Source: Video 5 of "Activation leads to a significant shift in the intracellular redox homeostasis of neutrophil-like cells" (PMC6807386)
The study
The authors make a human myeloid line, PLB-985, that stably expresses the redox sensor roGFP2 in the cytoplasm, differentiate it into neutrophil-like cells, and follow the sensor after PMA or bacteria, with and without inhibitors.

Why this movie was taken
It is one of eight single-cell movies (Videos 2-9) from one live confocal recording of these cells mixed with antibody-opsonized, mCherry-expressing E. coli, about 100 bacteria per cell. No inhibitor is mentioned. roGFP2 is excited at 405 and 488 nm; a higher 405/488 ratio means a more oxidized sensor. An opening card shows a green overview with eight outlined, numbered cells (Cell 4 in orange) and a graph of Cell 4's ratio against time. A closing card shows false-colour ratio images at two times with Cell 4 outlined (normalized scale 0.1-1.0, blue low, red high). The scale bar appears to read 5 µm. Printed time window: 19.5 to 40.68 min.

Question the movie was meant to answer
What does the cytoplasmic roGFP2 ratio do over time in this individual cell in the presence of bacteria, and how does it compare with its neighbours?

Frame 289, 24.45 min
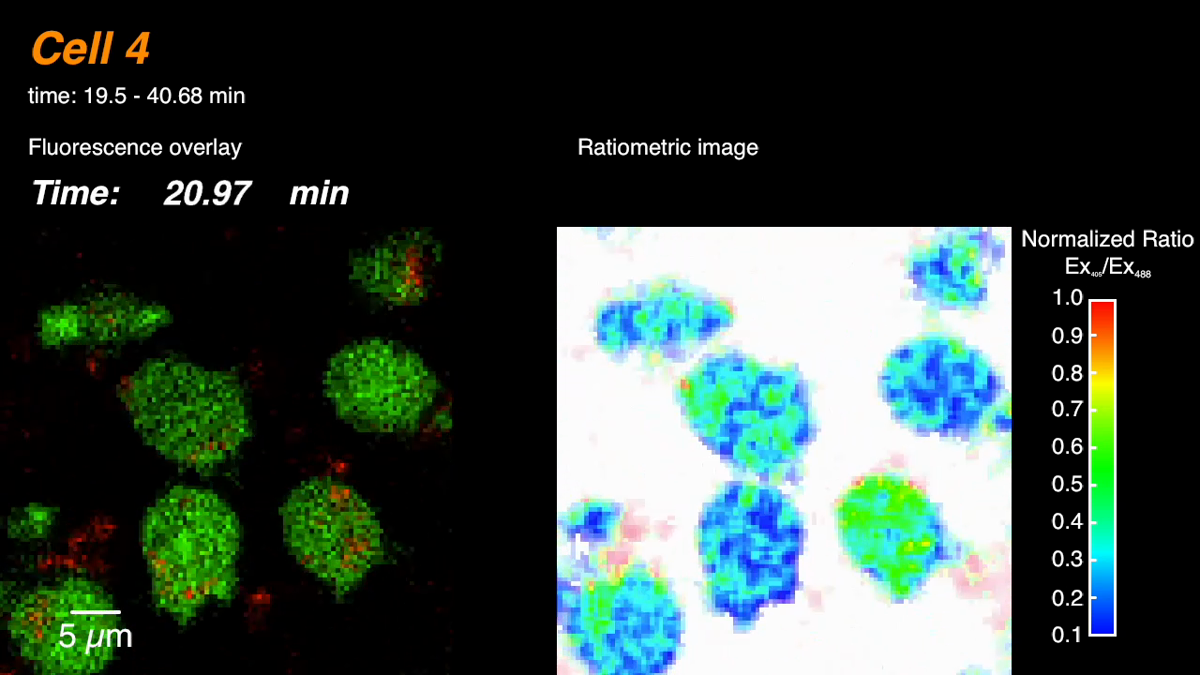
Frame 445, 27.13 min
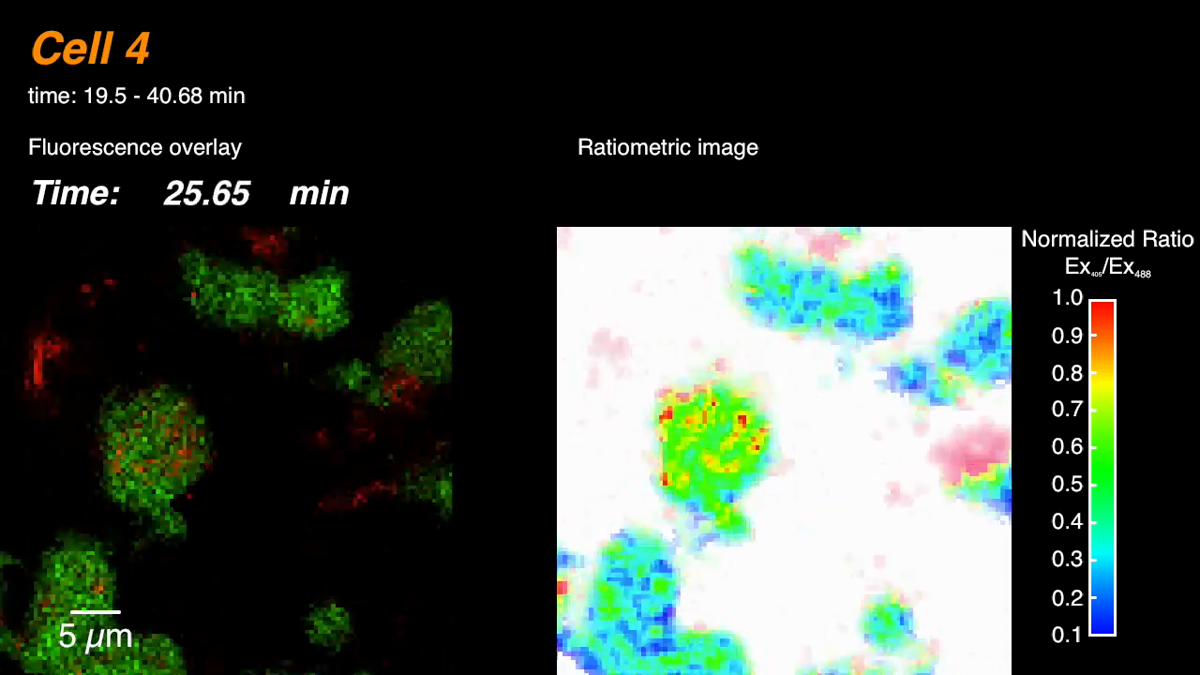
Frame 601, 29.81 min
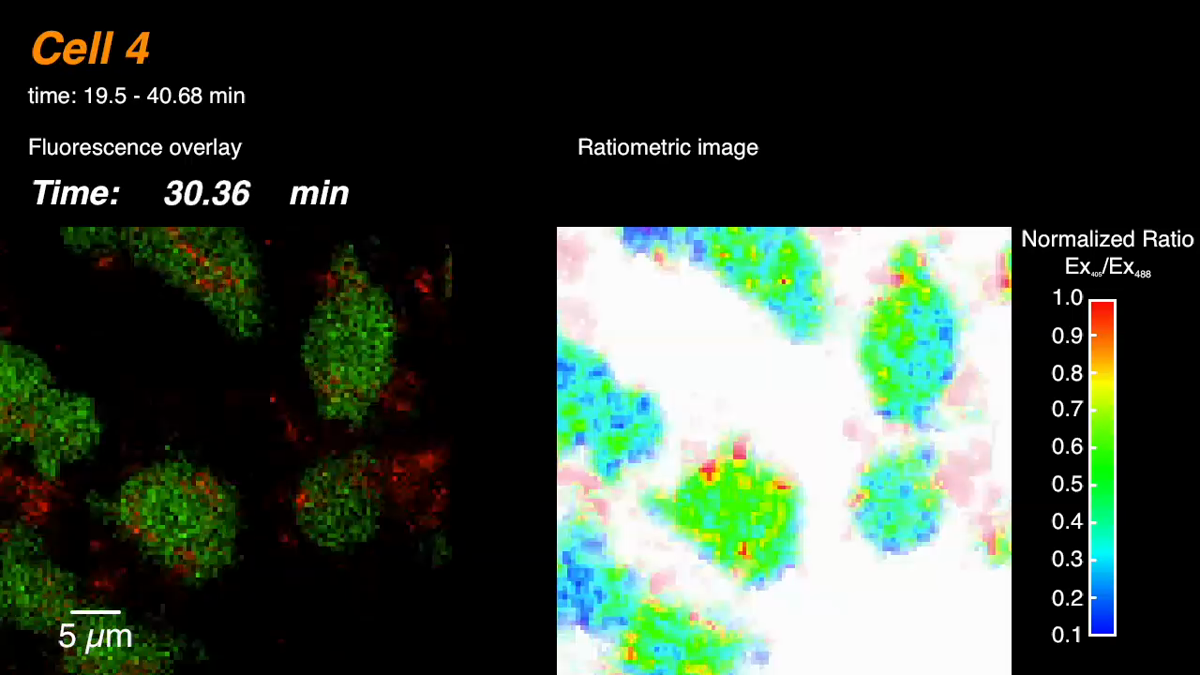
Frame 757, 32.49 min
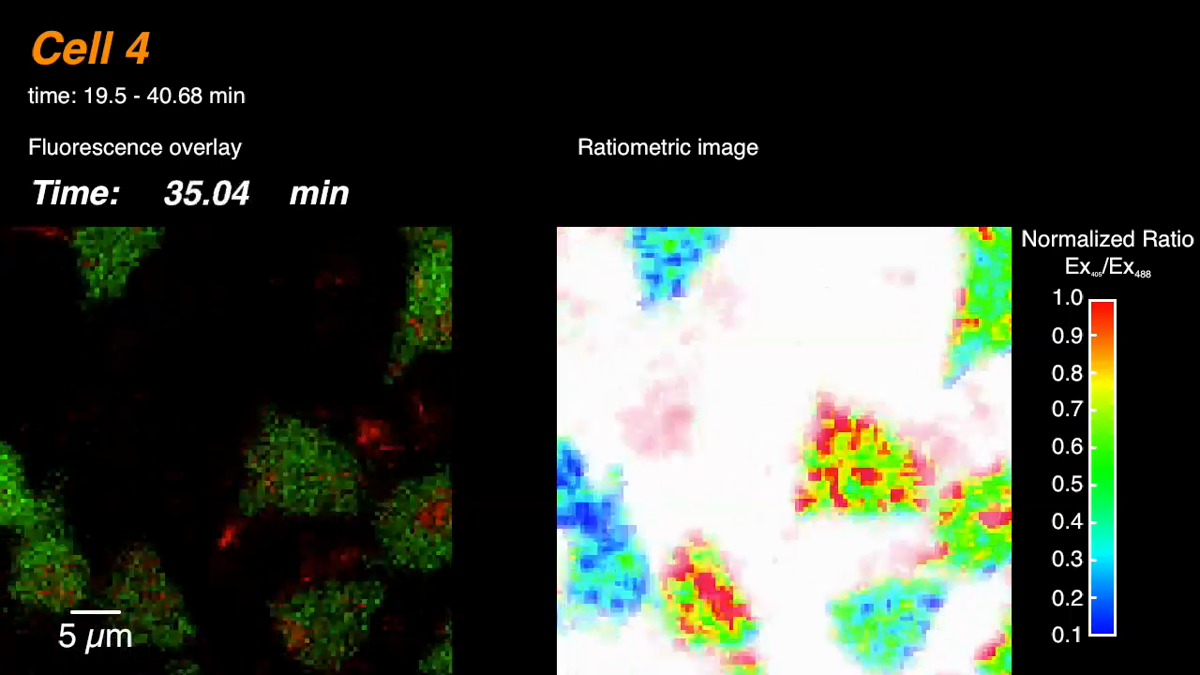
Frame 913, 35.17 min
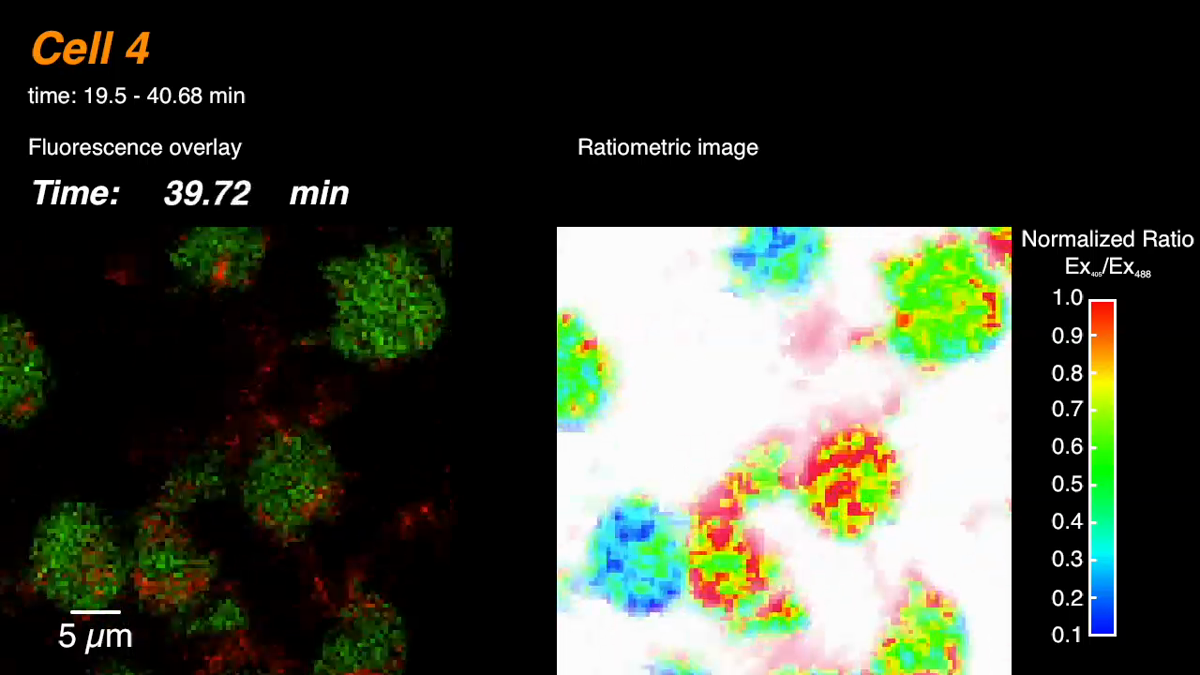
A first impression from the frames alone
Cell 4 oxidizes in steps, with partial re-reduction between rises. Frames and notes: the cell's average goes from about 0.45 to 0.70, back to 0.53, up to 0.80, down to 0.73 and up to 0.87. The opening graph has the same shape, yet the movie card summarizes it with one straight slope. Established: roGFP2 is reversible and follows the balance between glutathione oxidation and NADPH-fed reduction. Inference: one cell may receive pulses of oxidant that its reducing system partly clears, so the fitted slope mixes pulse size, spacing and recovery rate. The reversal at 27-29 min is the stronger one. The later reversal is partly shared with the lower neighbour and could be a focus or section effect.

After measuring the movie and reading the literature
One immune cell's oxidation briefly reverses mid-rise
In one of seven tracked neutrophil-like cells mixed with bacteria, the oxidation signal swung back for about three minutes before climbing again, a dip that the paper plots but does not discuss and whose cause is untested.

The deciding tests cannot be run on this file: there are no raw 405 and 488 stacks, no pH control and no inhibitor movie of single cells. A substitute test was inconclusive. If the sensor was being reduced, the 405 signal should fall as the 488 signal rises. A reconstructed 405 signal does so for 26.9-27.8 versus 28.3-29.3 min, but in only 26 of 70 choices of window, and it rises if the fall is measured from 26 min. It was also flat during the cell's net oxidation, so it is a weak witness.

What is seen is clear. In 1 of 7 labelled cells examined, Cell 4, the decoded ratio rises from 0.45 to about 0.65, falls to 0.53 at 28.3-29.3 min, climbs to about 0.78, eases to 0.73 and ends near 0.84. The first fall is present in 70 of 70 window choices and in the authors' own curve. The cell was tracked continuously through it and stood apart at its lowest point.

I favour real partial re-reduction, at about 60%. The two channels behave in the dip as they do in Cell 4's rises, and unlike the near-equal scaling that a focus change should give. A background large enough to fake it would exceed what is fitted in this cell. Neighbours and the wide field do not dip then. Against this, dim pixels read high in every cell, the peak near 26.5 min lies in a dim section, and at matched brightness the fall shrinks to 0.64-0.57, or 0.62-0.57 from the dim window.

The second reversal is weaker. Both channels rise together, a modest offset cancels it, and other tracks dip around then. It may be optical. A loss of section interrupts the record near 32 min.

The dip did not recur: 0 of 6 other single-cell movies had a comparable one; long tracks fell back by at most 0.07, against 0.17. Cell 7's graph dips near 28 min but its pixels do not; a paler cell lies against it, so inclusion of that cell is likely, though inferred. Cell 8 was not checked.

The cause is untested. No uptake was tied to a step, so oxidant pulses are conjecture. Reversibility of the sensor is established, and the paper reports a small population-level decrease after PMA.

Figure 4E already plots this curve with one slope through it, and 4A smooths it; the passages read do not mention the reversal. The nearest other paper opened, PMC5839695, puts the sensor in the bacteria. Little is left as new beyond a pixel check of one plotted dip.

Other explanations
1. Brightness, section or focus effect with residual 405 background: about 25% for the first dip, about 50% for the second. For: in every cell dimmer pixels read higher; ratio and green correlate at -0.86 to -0.88 around the dip, which redox would also give; from the 26.5 min peak to 27 min both channels rise (70 to 84, 47 to 54); the second dip has proxy elasticity 0.60 and an offset of 23 units cancels it. Against for the first dip: needed offset 35-71, elasticity like that of the rises, remaining fall at matched brightness.
2. Overlap with a reduced neighbour, about 10%. For: contact at 27.5-27.8 min; added light of low ratio could explain the change measured from 26 min. Against: low ratio fills the cell when it stands apart.
3. Field-wide focus, laser or normalisation step, under 5% for the first dip; open for the second, where other tracks have minima at frames 856 and 868.
4. Identity swap, under 5% for the first dip: continuous track of frames 241-646.
5. pH or cell shape: untestable. Bleaching cannot make green recover.

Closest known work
Nearest opened: PMC6807386 itself. Same curve in Fig. 4E, fitted through and not discussed; a population-level minor decrease after PMA is reported.
PMC5839695 (opened): same group and PLB-985/E. coli system, but the sensor is in the bacteria. roGFP2-Orp1 there recovers after an external H2O2 bolus and is oxidized within seconds of phagocytosis. It differs in compartment and stimulus.
Not opened (abstract openings): PMC7760232 and PMC11519816 (reversible roGFP responses in neurons), PMC3660327 (p47phox-linked roGFP).
What is left as new: only the remark that one host cell's plotted reversal survives pixel checks. Six searches found no single-neutrophil roGFP record of step and recovery, but coverage is limited.

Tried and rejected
Identity swap at the first dip (rejected). Field-wide dip at 27-29 min (rejected). Pure constant background (unlikely for the first dip, not rejected for the second). mCherry bleed-through (rejected). 'Channels move in opposite directions' as proof of redox (tried; depends on the window, 26 of 70, so not relied on). Cell 7's plotted dip as a replicate (rejected: pixels stay 0.85-0.97 from 26 to 30 min while a less oxidized cell lies against it). The 0.84 spike near 32.5 min as biology (rejected: cells out of section and tracker switched).

